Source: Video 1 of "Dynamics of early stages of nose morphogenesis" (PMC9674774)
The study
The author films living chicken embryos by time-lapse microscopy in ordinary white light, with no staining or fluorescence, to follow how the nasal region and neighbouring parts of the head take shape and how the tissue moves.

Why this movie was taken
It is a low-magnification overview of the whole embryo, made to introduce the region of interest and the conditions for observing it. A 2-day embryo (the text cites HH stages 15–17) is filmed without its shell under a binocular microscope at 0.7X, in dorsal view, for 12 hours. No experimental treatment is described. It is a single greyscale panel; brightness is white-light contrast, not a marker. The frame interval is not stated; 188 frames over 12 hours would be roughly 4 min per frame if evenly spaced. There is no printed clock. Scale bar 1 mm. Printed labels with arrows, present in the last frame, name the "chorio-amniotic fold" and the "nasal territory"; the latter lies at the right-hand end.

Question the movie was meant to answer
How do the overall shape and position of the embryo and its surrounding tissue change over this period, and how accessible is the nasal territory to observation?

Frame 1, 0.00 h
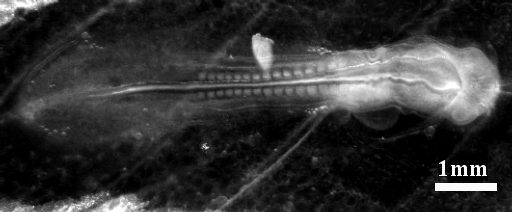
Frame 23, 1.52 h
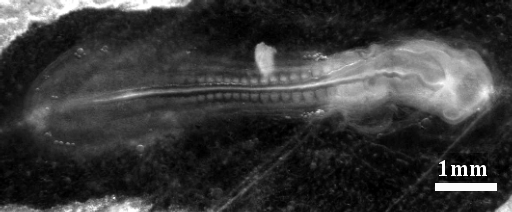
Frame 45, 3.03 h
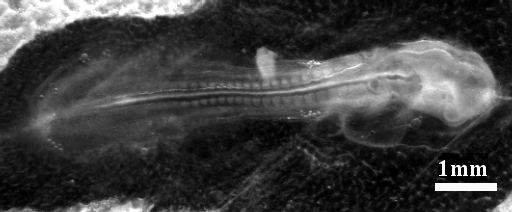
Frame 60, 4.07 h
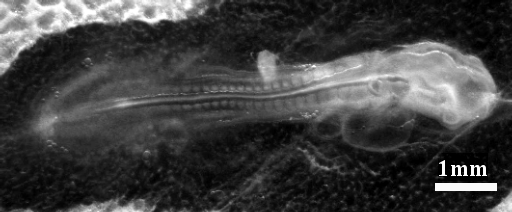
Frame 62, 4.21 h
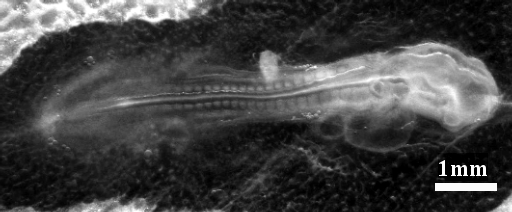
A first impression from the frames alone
The steep neck bend forms beside a bright clump attached at the left somites. Frames: a bright, tapered clump sits on the left side from 0 h, with its narrow end at the left somite row. It stays there all movie, becoming shorter and fainter. From about 5.7 h the axis bends most steeply within a few tenths of a millimetre of it, and the trunk behind stays flat. The earlier notes do not mention the clump. Knowledge: chick torsion spreads tailward from the head and normally has a moving front. Inference: the clump may be coagulated albumen or vitelline membrane remnant that glues embryo to membrane, so turning tissue ahead of it bends against a held point. If so, the bend's position is partly accidental, and the embryo is a natural experiment in local pinning. The torsion front may simply have reached this level by chance.

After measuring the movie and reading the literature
Neck bend travels past clump; no pinning seen
In one filmed chick embryo the sharp neck bend forms next to a bright speck of material, but the body segments slide past the speck while the bend travels tailward, so the speck does not look like glue pinning one spot of the trunk.

What could not be tested comes first: this is one embryo, none of five other movies opened shows a rolling trunk, and there is no depth data and no experiment on the clump. Cause is therefore inferred.

A bright, tapered clump sits beside the left somites from the first frame, and the neck-trunk bend is later steepest next to it. I traced the midline, followed somite boundaries on straightened kymographs and tracked the clump through 174 frames. The bend grows from about 12 degrees at 4-5 hours to 64-69 degrees at 11-12 hours; from frame 84 its steepest point lies within 0.17 mm of the clump along the image axis. The coincidence is real.

The proposed pinning is not supported. The clump is not held to the somites: they move together for about 4 hours, but as the bend sharpens about 2.2 somites slide forward past it (boundary 6.6 at frame 84 to 4.4 at frame 174). Between frames 84 and 151 the clump moves 7 pixels, extraembryonic marks 10-13 and left somite boundaries 17-26. Nor is the bend fixed to one body level: the point where the axis has turned 12 degrees travels tailward about 3.2 somites in 5.2 hours at three of three smoothing settings. The clump also looks as if it lies under the embryo, since body-wall lines, a somite and later a fold are drawn over it. 'Shorter and fainter' is then mainly veiling of its near end, plus a modest dimming of the far end, mostly early.

Some measurements went the other way. A nearest-point projection of the clump shows no tailward slide (7.25 to 7.97); I set it aside because the axis curves round the clump. The curvature peak moved headward 0.4-1.4 somites before frame 90, when the bend was shallow. The clump lags the extraembryonic marks by several pixels. An early attachment that later let go is not excluded.

The simplest account is a normal torsion front, nearly stationary relative to yolk and membranes while the trunk feeds through, beside incidental debris. Tailward spread is recalled staging knowledge, not a paper opened here. The author's legend describes head flexure and a descending chorio-amniotic fold but passages found mention no clump. Supplementary Fig. S1 could not be opened. A fulcrum beneath the embryo remains possible. I rate this low in interest.

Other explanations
(1) Clump glues the left somites to a membrane and pins the bend (reader's reading): about 3%. For: proximity; clump and somites co-move to about frame 61, and only 0.4 somite has slipped by frame 84, so an early attachment that later released is not excluded. Against: 2.2 somites slide past afterwards; the front moves through tissue; clump appears beneath, not above.
(2) Clump is an unattached fulcrum or obstacle beneath the embryo, holding the bend in space: about 8%. For: bend-clump offset only 3-11 px from frame 84; clump lags the other marks. Against: no contact or local deflection shown; no control.
(3) Bend set by the descending chorio-amniotic fold: about 7% as sole cause. For: the printed arrow puts the fold beside the bend in the last frame; left bead-like blobs move back towards the clump. Against: causality untested, and it is hard to separate from normal torsion.
(4) Registration or splicing artefact: about 2%. Against: within-frame comparisons; trends are smooth between splices.

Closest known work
Nearest opened: PMC10973335 (passages), same author: the chick head normally rocks forward, reversed by electrical stimulation with rotation of head and neck. Same: live chick neck/head flexure. Differs: HH19-20, no clump, no somite-level front.
PMC10241863 (passages): raised vitelline-membrane tension disrupts posterior axis convergence at day 1-2. Same: extraembryonic mechanics matters. Differs: earlier stage, global tension, no local pin or torsion.
PMC3960272 (passages): anterior amnion fold depends on the head sinking into the proamnion. Relevant to the fold only.
PMC4129494 (abstract only): heart c-looping model.
Tailward progress of trunk rotation with stage is standard HH staging, recalled; no open paper on it was found. Left as new: only the measured bend-clump proximity in one embryo, with no demonstrated cause.

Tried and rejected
Peak curvature before frame 60 (too flat, jumps between levels). Nearest-midline-point foot of the clump (7.25 to 7.97 after frame 84, peaking at 8.4): opposite sign to the vertical foot, set aside because the axis curves round the clump; raw x displacements support the vertical foot. Right-row boundaries anterior of index 8 lost correlation, and left boundaries 9-11 were weak late. The speckle left of the clump was lost at the end (jumps back 7 px by frame 174), and the yolk-edge mark jumps in y, so both are excluded from the frame-174 comparison. Searches for torsion mechanics gave nothing relevant.

